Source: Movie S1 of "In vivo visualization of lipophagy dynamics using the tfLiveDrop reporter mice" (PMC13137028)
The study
The authors make a reporter mouse for lipophagy, the delivery of lipid droplets to lysosomes by autophagy, and use it in cultured cells and in several organs. The reporter, tfLiveDrop, is mCherry-eGFP fused to the lipid-droplet-targeting domain of GPAT4. eGFP is quenched at acidic pH; mCherry is not.

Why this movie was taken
It is part of testing the reporter in living cells. Primary renal tubular epithelial cells from male CAG-Cre;tfLiveDrop+/- mice were given 0.2 mM free fatty acids for 24 h to load lipid droplets, then kept in serum-free medium (12 h chase). mCherry is red, eGFP green, LysoTracker Deep Red (acidic lysosomes) is shown in blue; red with green looks yellow, red with blue looks magenta. Single panel, confocal, 60x oil objective. The white box labelled 1A marks the authors' region of interest. The movie covers about 8 min (8 min 2.38 s); no clock is printed. Scale bar 10 µm. Exactly when in the chase it was filmed is not clear.

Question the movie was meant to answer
How do the reporter's red and green signals behave over time, and how do they relate to the lysosomes?

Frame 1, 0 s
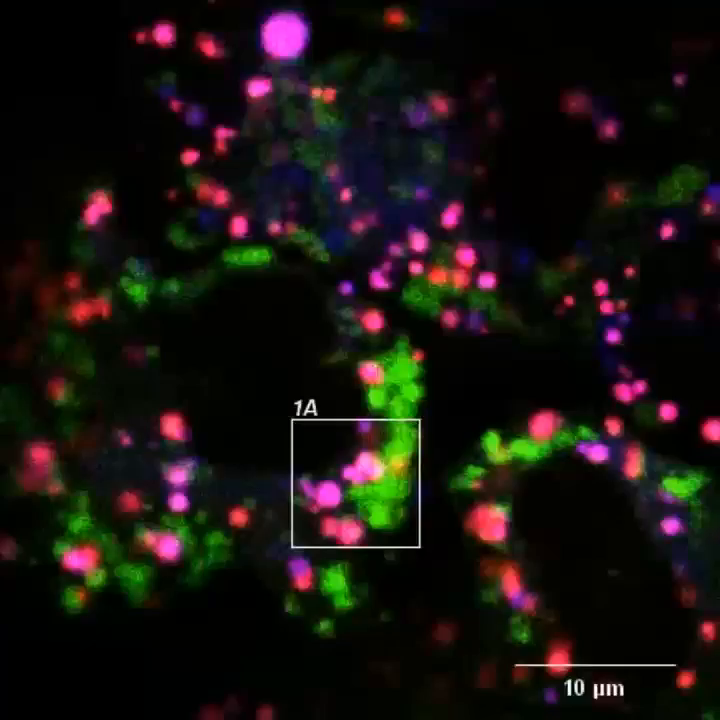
These kidney tubule cells store surplus fatty acid as triglyceride in lipid droplets, and once the supply stops they can draw on it by cytosolic lipolysis or by lipophagy, in which autophagy delivers droplet material to lysosomes. The GPAT4 domain anchors tfLiveDrop in the droplet's phospholipid monolayer, so the tag should travel with whatever is engulfed. In an acidic lumen eGFP is quenched, while mCherry keeps fluorescing and, as known from other tandem reporters, resists degradation. The movie tests whether loss of eGFP coincides with LysoTracker-positive compartments, and how the two populations meet.

Both populations already exist. eGFP-bright droplets, still at near-neutral pH, cluster around large dark ovals that are probably nuclei. They show little mCherry, perhaps because mCherry matures slowly or because the display is scaled to intensely mCherry-loaded lysosomes. Scattered round bodies, mostly about 1–1.5 µm with one near 3 µm, carry mCherry with little eGFP; many are LysoTracker-positive, which fits reporter already delivered to lysosomes. Those with weak LysoTracker may be less acidic or simply have taken up less dye. In 1A, such lysosomes abut a droplet cluster, with a small spot carrying both fluorophores at its edge. That could be an early intermediate or just overlap; one frame cannot show transfer.

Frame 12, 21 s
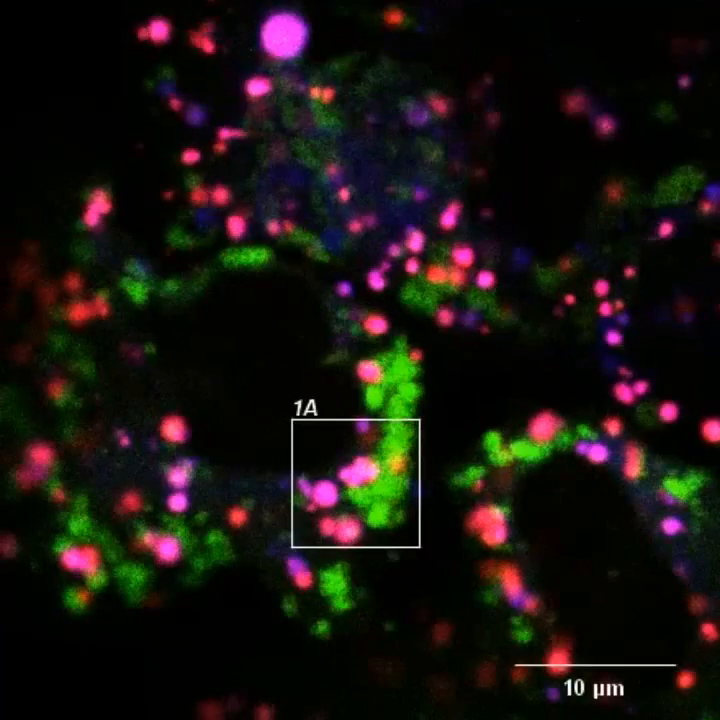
Over these 21 s lysosomes and droplets in 1A move together, by only 0.1–0.2 µm toward the large dark oval, and no droplet visibly loses its eGFP. Elsewhere several mCherry-rich bodies shift by a few tenths of a micrometre, and a touching pair above the large dark oval now sits slightly apart. The ~3 µm body stays put. Such short, uncoordinated shifts suit thermal jostling or brief motor tugs on microtubules in crowded cytoplasm. The image refreshes only once here, so speeds and paths cannot be read.

In 1A, the LysoTracker-positive bodies against the droplets keep touching them, while the pale overlap at their border shrinks. That overlap was therefore probably partly stacking of neighbouring organelles. The small spot carrying both fluorophores stays embedded in the cluster, which makes it more likely to be a droplet-associated structure of its own, perhaps a not-yet-acidified intermediate. Contact alone does not show that these lysosomes are taking up droplet material.

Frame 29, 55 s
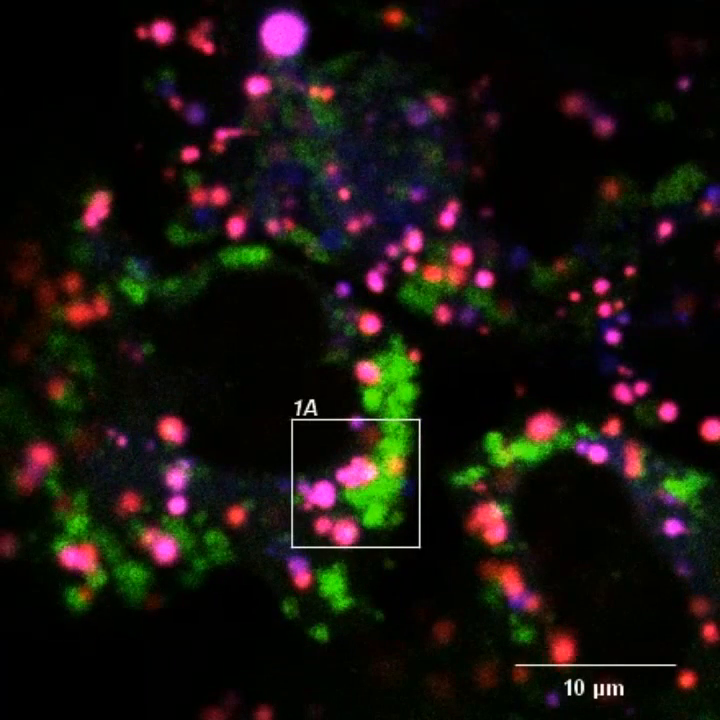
The lysosomes beside the droplets in 1A seem to share the cluster's motion: over these 34 s the droplets, the mCherry- and LysoTracker-positive bodies touching them and the spot carrying both fluorophores all drift about 0.2 µm the same way, keeping nearly the same arrangement. Organelles farther off barely follow, so this is local movement of the cytoplasm rather than stage drift. It fits tethering, but organelles packed into the same pocket of cytoplasm would be carried together too. The spot still holds both signals, so any acidification there is slower than about a minute, or it is not on that path.

Elsewhere, individual bodies move independently. One mCherry-rich body near the second dark oval shifts about 0.7 µm, perhaps by a motor-driven step, and a small mCherry spot appears between the cells, probably entering the focal plane. No droplet visibly loses eGFP, and no mCherry body visibly gains LysoTracker, so delivery to lysosomes has still not been caught in the act.

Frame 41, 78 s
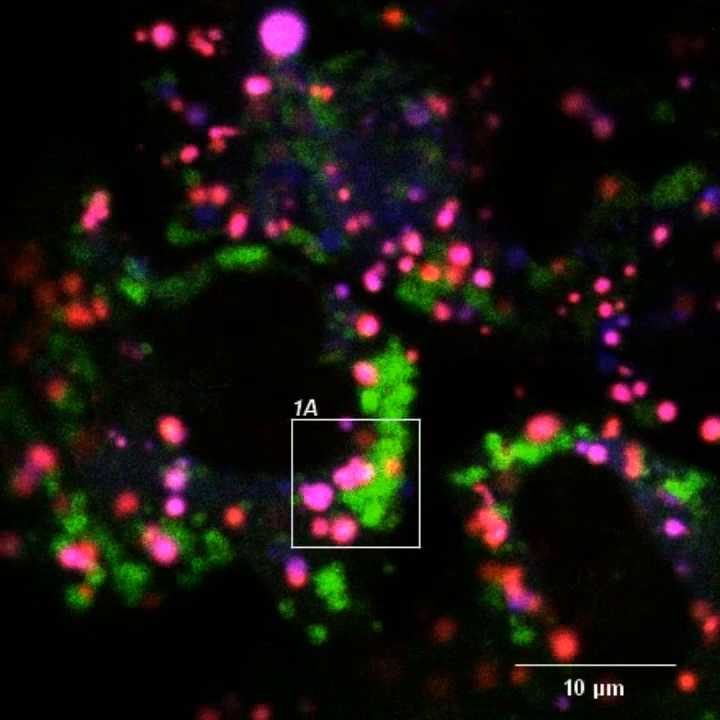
One mCherry-rich lysosome-like cluster beside the second dark oval changes shape: a thin curved process about 1.5 µm long now reaches from it toward the nearby droplets, where before there was only a faint spot above a rounded mass. It carries mCherry but little LysoTracker. It may be a tubule drawn out along a microtubule by a kinesin; in starved NRK kidney cells, tubules like this regenerate lysosomes and are only weakly acidic. However, those tubules largely exclude luminal cargo, so small bodies lining up, or a curved edge entering focus, remain possible. The image refreshes only once, so its growth cannot be timed. The pale overlap on this cluster gives way to a separate eGFP patch alongside, which suggests stacking rather than quenching.

In 1A, droplets and lysosomes again drift together by about 0.2 µm, keeping contact, while a small LysoTracker-positive body nearby moves about 0.6 µm on its own. The embedded spot still carries both fluorophores, so delivery remains unseen.

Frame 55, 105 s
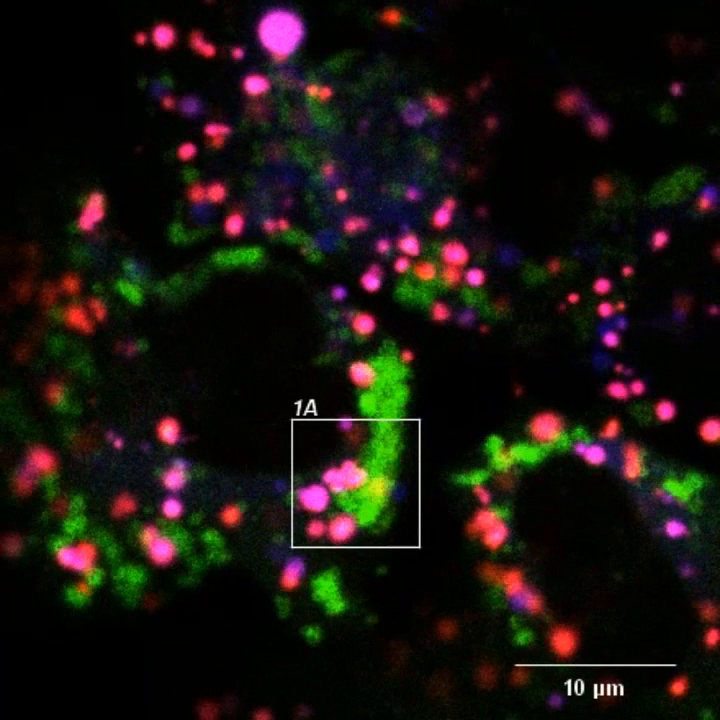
The spot carrying both fluorophores in 1A now appears to move through the droplet cluster: it lies about 1.5 µm away, nearer the lysosomes, while the cluster drifts only about 0.3 µm. If it is the same structure, it is less firmly embedded than I suggested and may be a mobile vesicle or a droplet being repositioned. Its signal shifts toward eGFP, the opposite of acid quenching, probably because it now overlaps more droplet signal. A different structure entering focus would look the same: the spot was still in its old place at 80 s and in the new one at 100 s, with no image between.

The large LysoTracker-positive body against the droplets resolves into several lobes, so it was probably a packed group of lysosomes rather than one, although fission cannot be excluded. Near the second dark oval, the thin mCherry process keeps most of its length, about 1.2 µm, but a gap now separates it from its cluster. A retracting tubule would have shortened back into the cluster, so a pinched-off tubule or a separate elongated body fits better. Delivery remains unseen.

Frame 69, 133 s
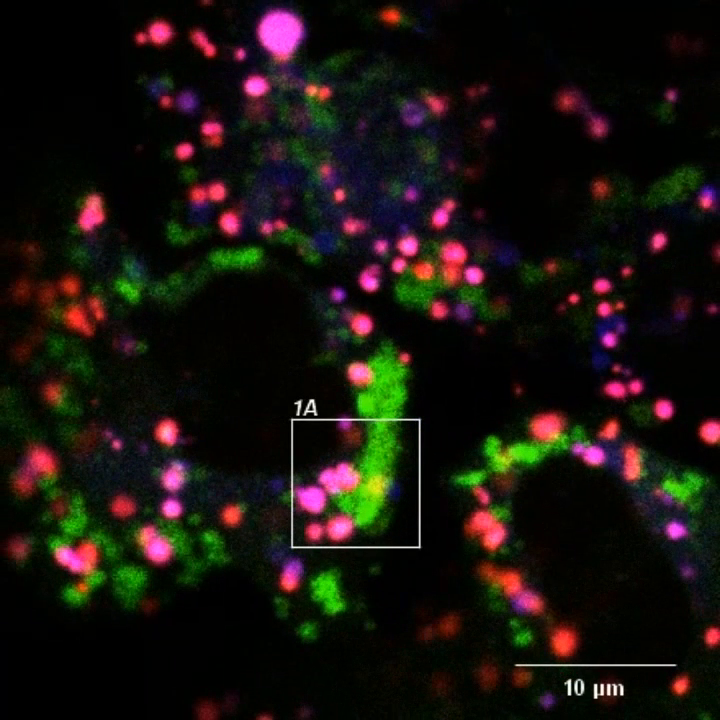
The spot carrying both fluorophores in 1A is holding its new position: over these 28 s it stays within about 0.1 µm, beside the lysosomes, and keeps both eGFP and mCherry. Whatever brought it there was not steady transport through the cluster, and a different structure entering focus still fits. A neutral compartment not yet fused with a lysosome would look like this, but so would a droplet overlapping an mCherry body. The adjoining lysosomes pack slightly closer yet keep distinct lobes, so they have not visibly fused.

The ~3 µm body, round at the start, is now pear-shaped, with one pole drawn out toward its cell's interior. Pulling on its membrane or a small mCherry body docking there would both do this.

Near the second dark oval, the short mCherry piece remains apart from its cluster, which favours a separate body or pinched-off fragment over continuing retraction. Just below, a LysoTracker-positive body overlaps more with a neighbouring mCherry body, which could be contact or stacking and does not show acidification. No droplet visibly loses eGFP.

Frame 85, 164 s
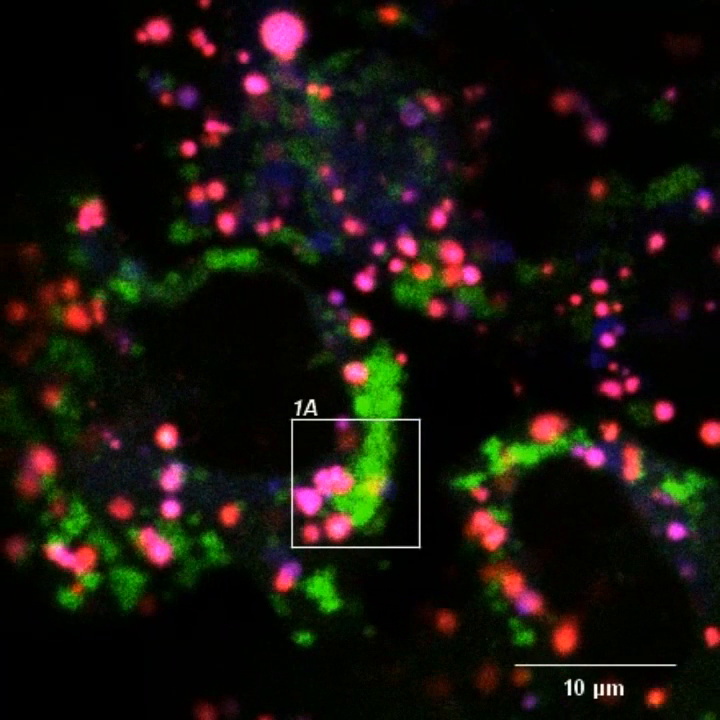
The lysosomes and droplets in 1A stay together as a unit: both drift about 0.3 µm toward the large dark oval, and the spot carrying both fluorophores travels with them. It looks slightly more drawn out toward the lysosomes, but it keeps its eGFP, so about a minute beside acidic bodies has brought no visible quenching. That favours a droplet overlapping an mCherry body, or an intermediate that has not fused.

The ~3 µm body keeps its mCherry while its LysoTracker signal falls by about a fifth, although most other lysosomes keep theirs almost unchanged. Dye bleaching or a focus change across the field would not single it out, so it is probably losing dye or some acidity. eGFP does not reappear in it, but a modest rise from a very acid pH would leave eGFP quenched.

Below the second dark oval, an mCherry body disappears and a similar one lies about 1.7 µm away. If it is the same organelle, a motor-driven run is likelier than jostling; otherwise two bodies crossed the focal plane. A small LysoTracker-positive body nearby ends about 1 µm away in roughly the same direction, after a short excursion the other way. Uptake of droplet material remains unseen.

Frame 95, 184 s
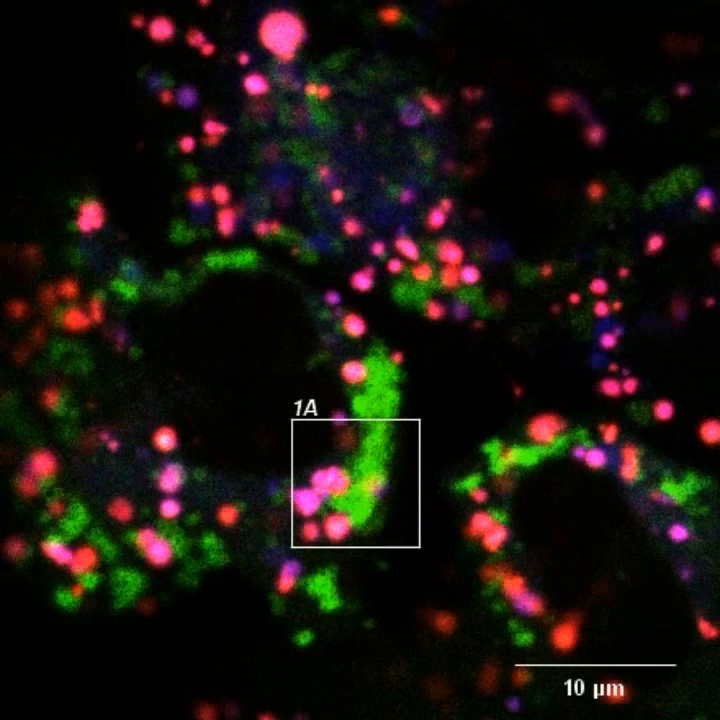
Lysosome-like bodies are most mobile in the cytoplasm below the second dark oval. One mCherry-rich body there disappears and a similar one lies about 2.6 µm away, while a small LysoTracker-positive body shifts about 1 µm in the same general direction. Together with the similar shifts in the last interval, this favours motor-driven runs along shared microtubules over jostling, though bodies crossing the focal plane remain possible. A nearby mCherry-rich body grows a short point, perhaps from motor pulling or a neighbour overlapping it.

Above the large oval, one lysosome leaves its neighbour and now touches another, still as a distinct lobe. Such contacts can permit brief content exchange, but none is shown here.

In 1A, the spot carrying both fluorophores loses about a tenth of its eGFP while its mCherry holds, and a faint LysoTracker signal now abuts its outer edge. The direction is what acidification would give, but the loss is small, most eGFP persists, and a LysoTracker-positive organelle sliding over that edge as the droplets drift about 0.1 µm toward the oval would look the same.

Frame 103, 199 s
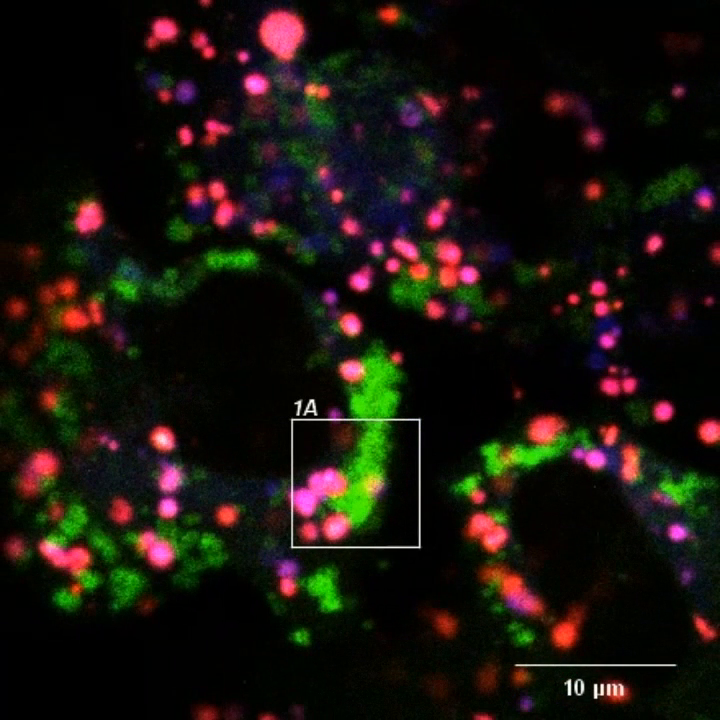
In 1A, the spot carrying both fluorophores and the LysoTracker signal at its outer edge now form a closer pair: the spot brightens slightly in mCherry, its eGFP does not fall further, and its outer side looks paler where the signals overlap. A small mCherry-loaded lysosome pressing against the droplet, or a shift in focus, would explain this. Fusion followed by acidification is not supported, because eGFP remains in the spot. The lysosomes on the other side of the cluster shift only 0.1–0.2 µm and keep their lobes.

Below the second dark oval, most mCherry-rich bodies now stay put, while the small LysoTracker-positive one moves about 0.7 µm back the way it came. Such reversal fits opposing motors or loosely confined jostling better than a sustained run. The point on the nearby mCherry-rich body persists and looks slightly longer, which suits sustained pulling, though an adjoining body remains possible.

LysoTracker weakens further in the ~3 µm body while most other lysosomes keep theirs. That points to a change in this organelle, such as dye loss or a modest pH rise, more than to bleaching; eGFP stays quenched.

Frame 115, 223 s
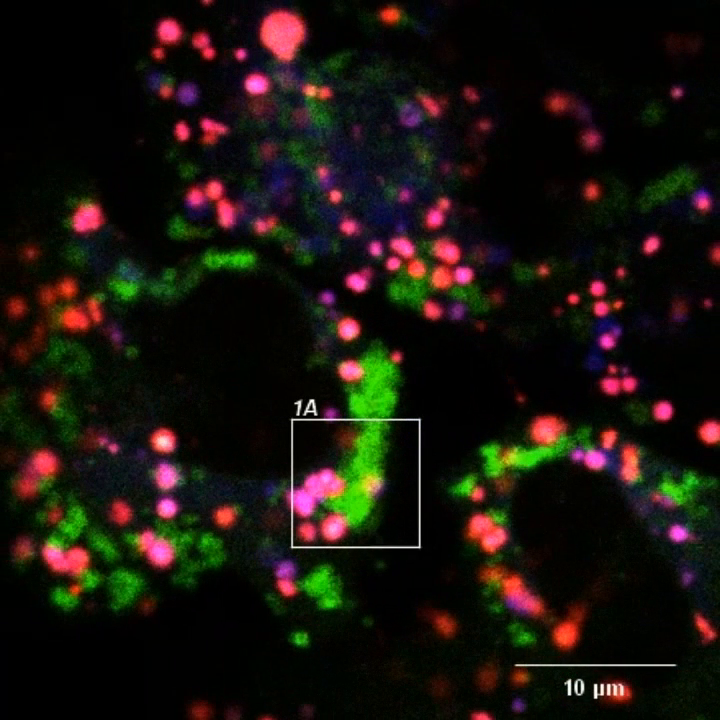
The spot carrying both fluorophores in 1A and the LysoTracker-positive structure at its outer edge stay paired, moving by no more than about 0.2 µm. They have now been adjacent for roughly 40 s, which makes a passing overlap less likely and suits a lysosome lodged or tethered against the droplets. eGFP persists in the spot, so nothing yet shows its contents reaching an acidic lumen. The lysosomes across the cluster also keep their contact and separate lobes.

Beside the large dark oval, on the side away from 1A, the end member of a short row of lysosomes has been gaining eGFP since the start while staying LysoTracker-positive, and now carries all three signals. Acidification would remove eGFP, so a droplet lying against it, or a neutral neighbour drawn into its outline, is more likely.

Above and beyond 1A, a group of mCherry-rich bodies and the droplet patch beneath them shift together by about 0.2 µm, again explained by either tethering or crowding in the same cytoplasm. In the upper cell, a small mCherry body that was touching a larger one now sits apart; with no bridge between them, loss of contact is likelier than fission. Droplet uptake remains unseen.

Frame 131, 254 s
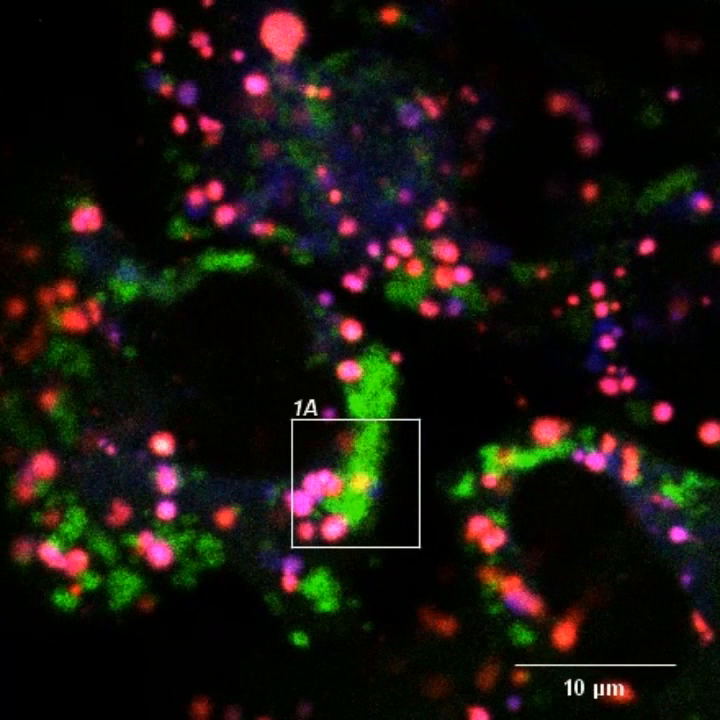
The spot carrying both fluorophores in 1A is separating from the LysoTracker signal at its outer edge: it shifts about 0.6 µm deeper into the droplet cluster, the cluster itself drifts only about 0.2 µm, and the pale overlap disappears. The LysoTracker-positive structure left at the edge carries little mCherry, so my idea at 199 s of an mCherry-loaded lysosome pressing on the droplet, and at 223 s of a tethered pair, now look weaker; it may be a lysosome that holds little reporter. The spot keeps strong eGFP and mCherry, which argues against fusion with that acidic body, though it could still be a neutral intermediate or a droplet overlapping an mCherry body.

Near the second dark oval, a small mCherry body moves about 1 µm away from an isolated eGFP patch toward the droplet strip, by a motor-driven step or by being replaced in this plane. The patch keeps its eGFP, so that contact shows no uptake. The pointed body's extension looks longer and fainter, which fits continued pulling or an adjoining body.

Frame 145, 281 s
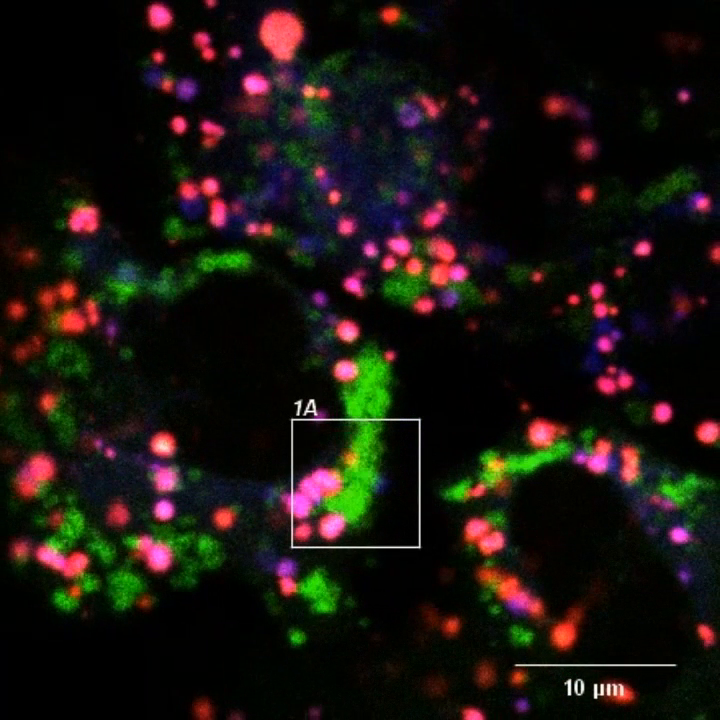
The spot carrying both fluorophores in 1A reaches the lysosomes and is lost there, the closest the movie has come to a delivery. It moves about 1 µm further inward and by 256 s docks on the end lysosome of the group, its mCherry continuous with that lysosome and its eGFP still bright. By 273 s no separate spot is left: the area carrying both signals has halved, while the end lysosome stays mCherry-rich and its LysoTracker is no weaker. Fusion followed by eGFP quenching would do this, and two steps in the same direction suit motor-driven arrival. Fusion of an autophagosome and direct engulfment by the lysosome, proposed for hepatocytes (PMC11124685), would look alike. It is not proof: the loss falls between two images, the lysosome's mCherry is too bright on this display to reveal a gain, and the spot could have slipped out of plane or behind the lysosome.

A second spot with both signals on the cluster's inner edge is a different structure. A faint mCherry body was already there while the first spot was docked, and it has since slid about 0.7 µm onto the droplets.

By the second dark oval, an mCherry body becomes pointed, then contacts the isolated eGFP patch. If it is the one that left at 254 s, it reversed direction, which suits bidirectional motors and repeated brief contacts. The patch keeps its eGFP.

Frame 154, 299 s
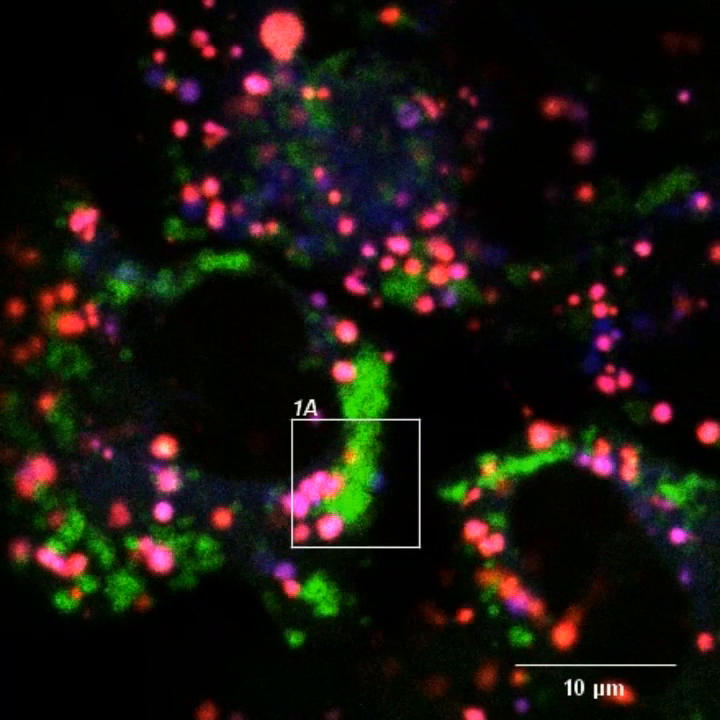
Lysosomes keep contact with droplets at several sites, and the possible delivery in 1A is not followed by a clean mCherry-only body. The end lysosome where the first spot was lost now shows a broader rim of mCherry and eGFP together, facing the droplets. That could be droplets stacking against it, or the missing spot pressed to its surface with its eGFP intact; the second possibility weakens the case for fusion and quenching at 273 s. The lysosomes keep their lobes and LysoTracker. The second spot carrying both fluorophores holds its place on the cluster's inner edge, within about 0.2 µm.

By the second dark oval, the mCherry body shifts about 0.4 µm and swings partly beneath the isolated eGFP patch, while the patch and the nearby spot with both fluorophores move about 0.3 µm the same way. Contact is therefore holding longer than the brief touches I suggested at 281 s, by tethering or shared crowding. Farther below, an mCherry body is replaced by a sharper one about 1 µm away, fitting a motor-driven step or a focal change.

